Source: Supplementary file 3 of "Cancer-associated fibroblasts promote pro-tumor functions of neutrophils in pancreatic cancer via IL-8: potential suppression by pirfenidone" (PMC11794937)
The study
The authors ask how cancer-associated fibroblasts (CAFs) and neutrophils affect each other in pancreatic cancer. CAFs are made by culturing WI38 human fibroblasts in medium conditioned by pancreatic cancer cells; medium then conditioned by these CAFs (CAF-CM) is given to neutrophils isolated from the blood of healthy volunteers.

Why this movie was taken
It belongs to the neutrophil life span assay. Human neutrophils in culture are labelled with CellTracker Red (red, cell label), and SYTOX Green is in the medium (green, a DNA dye that enters cells whose membrane is no longer intact). Single panel, confocal time lapse (FV10i), one frame every 30 min; the printed clock runs from about 28 s to 1 day 0 h 30 min. No scale bar. The assay was done with and without CAF-CM, and there are two AVI files; neither the caption nor the frames say which condition this one is, so the treatment is unsure.

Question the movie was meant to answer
How long do neutrophils stay alive in culture over about 24 h under this condition, for comparison with the other condition?

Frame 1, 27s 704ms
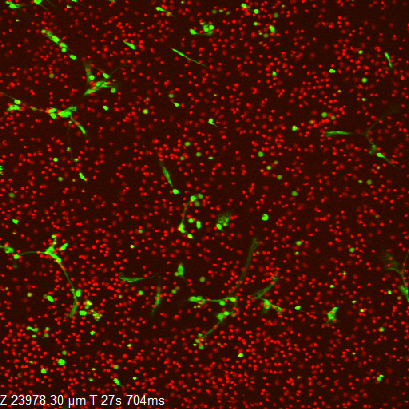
Human neutrophils leave the marrow as fully differentiated cells that no longer divide. Without survival signals, they are known to enter apoptosis within about a day. Cytokines such as G-CSF or GM-CSF can delay this, partly by sustaining the short-lived survival protein Mcl-1, so factors secreted by CAFs could plausibly extend their life. The assay tests that, although whether these cells received CAF-CM is unknown. CellTracker Red is trapped in the cytoplasm, while SYTOX Green reports DNA once the membrane fails. It therefore marks late death: an early apoptotic neutrophil still excludes it.

At the start, the population is largely intact: most neutrophils are small, rounded, CellTracker-positive and SYTOX-negative, and spread as a dense layer of separate cells. A minority have already lost membrane integrity. Some carry both labels, as expected of cells that are permeable but still hold cytoplasm, while other SYTOX-positive bodies show little CellTracker.

SYTOX also marks long, branching strands linking clumps, probably DNA released from lysed cells and stretched by flow, or neutrophil extracellular traps (NETs). Contaminating dead cells of elongated shape cannot be excluded. Because these structures are present within 28 s, they formed before imaging, perhaps during isolation and labelling, and set the baseline for counting later deaths.

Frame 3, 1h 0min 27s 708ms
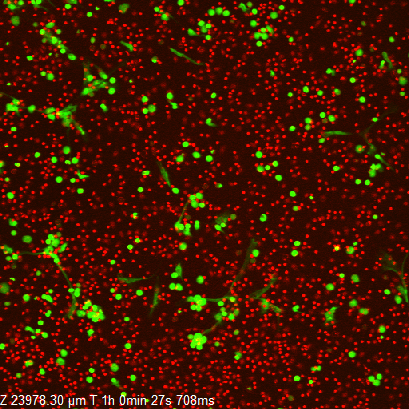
A subset of neutrophils takes up far more SYTOX during this first hour, mostly in the first 30 minutes, while most of the CellTracker-positive population still excludes it. More than half of the newly bright nuclei sit where faintly SYTOX-positive cells lay at the start, so those cells were already leaky and were still loading dye. The first frame therefore undercounted the dead, and makes a poor baseline for later deaths.

The stained nuclei become broad and rounded rather than shrinking into small fragments. That suggests chromatin decondensing and swelling, as in necrosis or early NETosis, although very bright staining can exaggerate size. Loss this early is probably from isolation damage or activation, since spontaneous apoptosis usually takes longer to breach the membrane.

The intact neutrophils are still shifting: only about half keep their place over the first 30 minutes and two thirds over the next, whereas most stained nuclei stay put. They are probably crawling, settling or both. Clumps along and at the ends of the strands become rosettes of SYTOX-positive cells, from fragile neutrophils already stuck there or cells that moved in. The strands themselves stay in place and do not extend, giving no sign of new NET release.

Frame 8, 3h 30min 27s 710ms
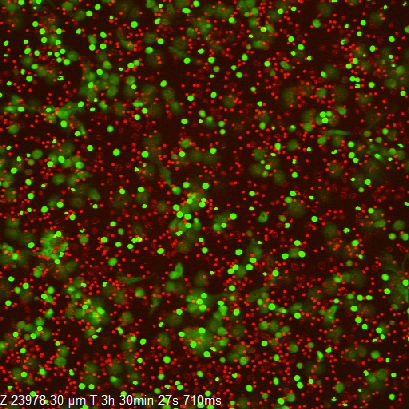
Neutrophils keep losing membrane integrity, and the chromatin of those that died earliest is now spreading out. Many nuclei that were compact and bright at 1 h broaden and dim into soft-edged clouds, most clearly between about 1.5 and 2.5 h. Most nuclei that first stain from about 1.5 to 2 h onward instead remain small and sharp to 3 h 30 min, so the change of fate comes early. Because these stay sharp, focus drift across the whole field cannot explain the clouds, although single bodies may lie out of plane.

In the first wave, SYTOX enters while the nucleus is compact and the swelling follows. In PMA-induced NETosis the order is the reverse, with chromatin expanding for up to an hour before the membrane bursts (PMC6138659). Passive swelling after necrosis therefore fits better, though SYTOX cannot exclude elastase or PAD4 acting on the dead nucleus. The strands stay in place, but the clouds could still act as diffuse extracellular DNA.

The cells now dying mostly come from neutrophils that were broad and weakly CellTracker-positive beforehand, perhaps spread or swollen, while the compact, strongly labelled ones mostly exclude SYTOX. Counting becomes harder, since faded clouds may be missed or merged, most of all in the rosettes.

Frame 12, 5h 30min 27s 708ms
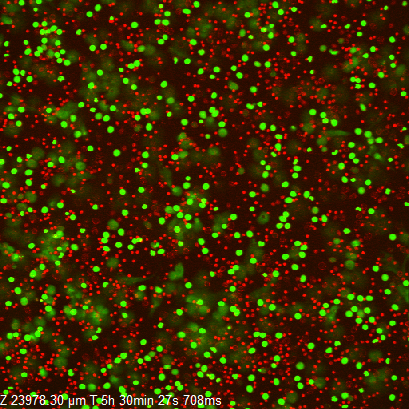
Neutrophils continue to die one by one, at some 60 to 70 per hour in this field, and those dying now mostly keep their chromatin together. Compact, bright SYTOX-positive nuclei become clearly more numerous, appearing singly and in small groups throughout the layer. Many already present at 3 h 30 min are still in place and sharp-edged two hours later, whereas many first-wave nuclei became clouds within about 90 minutes.

This points to a second route of membrane failure. The cells that take it are still mainly the broad, weakly CellTracker-positive neutrophils; more than eight in ten looked dim an hour before staining, and their nuclei are large once stained. Apoptotic cells usually shrink, so lytic death of spread or swollen cells fits at least as well as apoptosis ending in secondary necrosis. A few nuclei still soften and fade, so the two behaviours overlap.

The older clouds dim further while the SYTOX haze between cells rises, as expected if their DNA disperses; nuclease digestion or bleaching may contribute. Total SYTOX signal would therefore misstate cumulative death. Many CellTracker-positive neutrophils still exclude the dye and have largely stopped shifting position, so a substantial fraction survives past five hours.

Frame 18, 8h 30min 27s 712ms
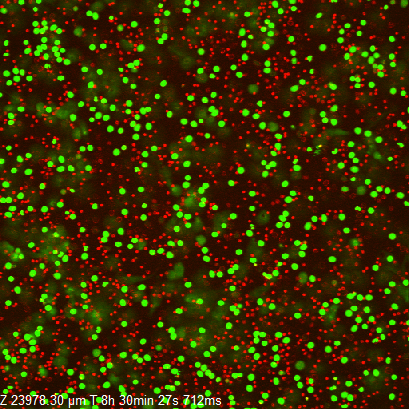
Neutrophil death continues as a slow, asynchronous trickle, with no second burst like that of the first hour. New compact, SYTOX-positive nuclei appear across the layer at about 40 per hour, slower than in the previous two hours, and most nuclei stained at 5 h 30 min remain sharp and in place three hours later.

The dying cells are still mostly the broad, weakly CellTracker-positive neutrophils, and their nuclei are large once stained. Each usually passes from dye-excluding to fully stained within about an hour, so membrane failure is quick even though the population dies slowly. Persistence of the chromatin would fit secondary necrosis, but a broad cell body beforehand fits lysis of a spread or swollen cell as well, and SYTOX cannot show any preceding apoptotic phase.

A minority of nuclei still broaden and fade, and the older clouds thin further. Dead cells therefore leave the visible count even as new ones enter it, so the net rise in bright nuclei understates the deaths. Continued chromatin dispersal or nuclease digestion could explain the loss.

About two thirds of the starting number of CellTracker-positive bodies still exclude SYTOX, so a substantial fraction keeps an intact membrane beyond eight hours. Some may already be committed to apoptosis.

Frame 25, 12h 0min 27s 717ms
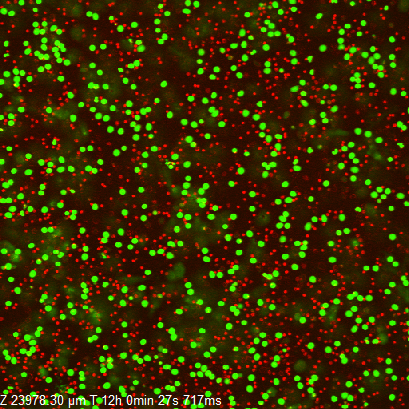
Neutrophils are still dying singly at twelve hours, at about 30 per hour, the slowest pace so far, and almost all of this later death keeps the chromatin compact. New sharp SYTOX-positive nuclei appear between the survivors, while most of those stained at 8 h 30 min remain in place.

The kind of cell that dies is changing. Until about 8 h 30 min most new nuclei arose from broad, weakly CellTracker-positive cells; by 10 h 30 min to 12 h about six in ten arise from compact, strongly labelled ones. Some small bodies carry both labels, probably cells caught soon after the membrane became leaky, before CellTracker escaped. A small, dense cell that leaks with condensed chromatin fits apoptosis ending in secondary necrosis better than the earlier deaths did, although non-apoptotic lysis remains possible.

Few nuclei now swell into clouds, and many first-wave clouds thin or vanish. Brief speckled SYTOX bodies are probably loose material moving during the scan, so they are weak evidence for nuclear fragmentation.

Almost 60% of the starting number of CellTracker-positive bodies still exclude SYTOX. They are no smaller than at the start, so their size is no sign of new shrinkage, but apoptotic cells could still be counted among them.

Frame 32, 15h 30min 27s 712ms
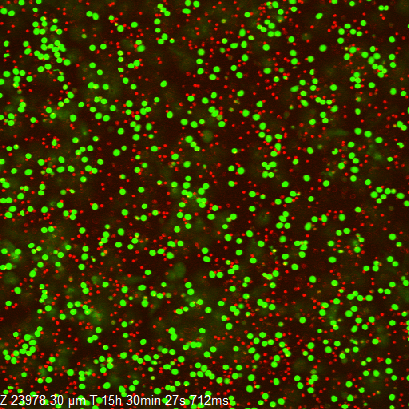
Neutrophil death continues at a slow, staggered pace, a little over 30 per hour: scattered compact SYTOX-positive nuclei join the layer, and most nuclei stained at 12 h remain in place and sharp. About seven in ten new nuclei now arise from compact, strongly CellTracker-positive cells, consistent with apoptosis ending in secondary necrosis. By 15 h 30 min slightly more small bodies show weak SYTOX, some of them with CellTracker. These may be cells starting to leak, but fragments carrying little DNA could look the same, and SYTOX does not show whether caspases were active.

Chromatin spreading has not stopped. A few nuclei that were compact at 12 h swell into faint clouds; some of these disappear within about 30 to 60 minutes, and at least one persists. A stable corpse can therefore still lose its chromatin late, probably as its nuclear remnants give way, although drift out of plane could mimic single losses.

Many CellTracker-positive bodies still exclude SYTOX, but by 15 h 30 min to 16 h their number has fallen to about half of that in the first hour. That is the nearest thing here to a median time to membrane failure, although bleaching and dye loss could bring it forward.

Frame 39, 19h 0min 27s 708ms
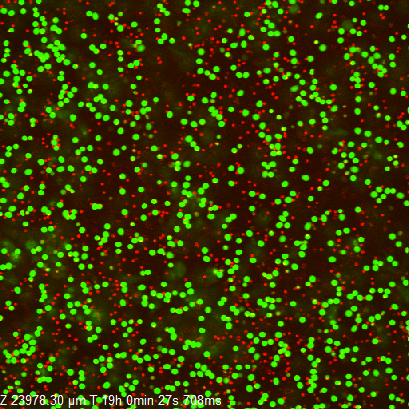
Neutrophil death speeds up between 15 h 30 min and 19 h: about 50 nuclei per hour become SYTOX-positive, against 30 to 35 over the preceding seven hours, although fewer intact cells remain to die. Each survivor is therefore roughly twice as likely to fail per hour as around midday of the culture, as expected when a cohort of similar age reaches the end of its apoptotic programme.

More than eight in ten of these new nuclei arise from compact, strongly CellTracker-positive cells, and they are smaller than those of the first eight hours, as expected of condensed chromatin. CellTracker persists in many of them. Most pass from dye-excluding to bright within about an hour, so each membrane fails quickly. Only a minority of the weak, double-labelled bodies present at 15 h 30 min brighten; others stay weak or fade, so some may be fragments with little DNA. Secondary necrosis fits these small nuclei, although non-apoptotic lysis could look similar.

The CellTracker-positive, SYTOX-negative pool falls from about half to about 40% of its starting number. Bleaching or dye leakage could exaggerate this loss, so SYTOX is the safer death readout. Most older nuclei persist; a few soften into clouds or vanish, so chromatin loss remains a minor late fate.

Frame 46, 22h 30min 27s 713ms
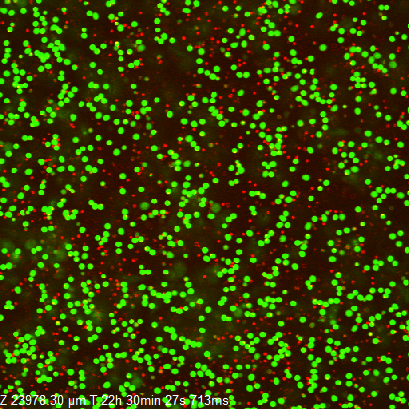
The neutrophil layer keeps losing intact cells one by one, at about 45 per hour. Because the pool is shrinking, this is a high rate per survivor: roughly 6% of the remaining cells fail each hour, against 2 to 3% around 10 to 12 h. Nearly nine in ten newcomers arise from compact, strongly CellTracker-positive cells, are smaller than the older stained nuclei and often still carry CellTracker. They stay small an hour after staining, so incomplete loading is not the main reason. They are probably shrunken cells with condensed chromatin, as expected when apoptosis ends in secondary necrosis.

Most corpses hold their chromatin in place, but a few compact nuclei, including two near the centre, swell into dimmer, rounded bodies by 22 h 30 min. Stable dead nuclei can therefore still give way abruptly, probably as weakened chromatin loosens.

About 30% of the starting number of CellTracker-positive bodies still exclude SYTOX, so membrane-intact survival extends beyond 22 hours for part of the population. This is an upper limit on viability: in another study, 64% of healthy-donor neutrophils were apoptotic but still excluded a DNA dye after 20 h in culture, and only 23% were free of both signs (PMC3293802).

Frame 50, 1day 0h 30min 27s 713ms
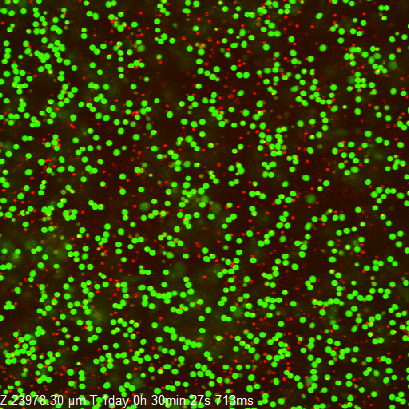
The neutrophils end the day still dying one by one, with no closing burst. SYTOX-positive nuclei keep appearing at close to the previous rate, a net gain of some 50 in two hours, many of them small and still carrying CellTracker. CellTracker-positive, SYTOX-negative bodies thin a little further, as expected if a staggered apoptotic programme keeps ending in membrane failure.

Most corpses stay sharp and in place, but one compact nucleus right of centre swells into a larger, dimmer body within the first 30 minutes. It then persists, as do the two that had swollen near the centre by 22 h 30 min. The chromatin probably loosens abruptly but remains held together, so late swelling need not lead to the rapid disappearance seen in some earlier nuclei.

SYTOX-positive nuclei now dominate, yet bodies equal to roughly a quarter of the starting number still exclude the dye beyond 24 hours. Some neutrophils therefore probably remain membrane-intact, although shrunken apoptotic cells or fragments could account for part of this remnant, and fading CellTracker could hide others. Whether CAF factors prolonged survival can only be judged against the other condition.

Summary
Blood neutrophils are short-lived cells that normally die by apoptosis. Without phagocytes to clear them, their corpses eventually leak, and SYTOX Green then reaches their DNA. At 28 s most cells hold CellTracker and exclude SYTOX, but a minority are already permeable, and SYTOX-positive strands predate imaging. A burst of dye uptake fills the first hour, partly from cells that were already leaky and probably from isolation damage or activation. By 3 h 30 min many of these nuclei have spread into dim clouds.

From about 1.5 to 2 h, nuclei that become stained mostly stay compact and in place. Until about 8 h 30 min they come mainly from broad, weakly CellTracker-positive cells. After a lull near 30 deaths per hour around 9 to 12 h, deaths come increasingly from compact, strongly labelled cells, whose stained nuclei are smaller, and the pace rises again to about 45 to 50 per hour from 16 h. This later phase fits apoptosis ending in secondary necrosis. SYTOX-positive nuclei come to outnumber clearly labelled intact bodies at about 19 to 20 h, and dominate at 24 h 30 min.

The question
Neutrophils lose membrane integrity over the whole day. Bodies that hold CellTracker and exclude SYTOX fall to about 60% of their first-hour number by 12 h, half at about 16 h, 40% by 19 h and roughly a quarter at 24 h 30 min. This is a count of bodies, not a true median life span: bleaching, weakly labelled cells, vanished clouds and fragments all affect it, and SYTOX marks death later than apoptosis begins.

In the paper's other movie, which starts similarly, roughly half of these bodies still exclude SYTOX at 24 h 30 min. Its main loss comes at about 6 to 12 h and then slows, whereas here death speeds up again after 16 h. Its intact cells also keep shifting position for longer. Survival is therefore shorter in this movie, but each condition is a single field and neither is labelled, so the difference cannot be assigned to CAF-CM.

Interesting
About a quarter of nuclei that brighten in the first 30 minutes are still sharp three hours later, against some eight or nine in ten of those that brighten from 2 h onward. Early nuclei stain while compact and then swell, whereas in PMA-induced NETosis the chromatin expands before the membrane bursts (PMC6138659), so passive swelling after necrosis fits better. I am confident of the pattern, less of the mechanism. PAD4 and elastase inhibitors, with citrullinated histone H3 staining, would test it.

Two kinds of neutrophil seem to die in turn: broad, dim cells first, then compact, bright ones. The first could be spread or swollen cells that lyse, the second rounded cells completing apoptosis. I am confident of the order, but only moderately of the meaning, because CellTracker brightness also depends on cell thickness and loading. Annexin V, cleaved caspase-3 and a membrane dye would test it.

A few nuclei that had been compact swell abruptly late in the day, and some persist as dimmer bodies at 24 h 30 min. Residual proteases may loosen condensed chromatin after death. I am moderately sure, because focus drift could mimic single cases. Z-stacks with histone imaging and protease inhibitors added after death would help.

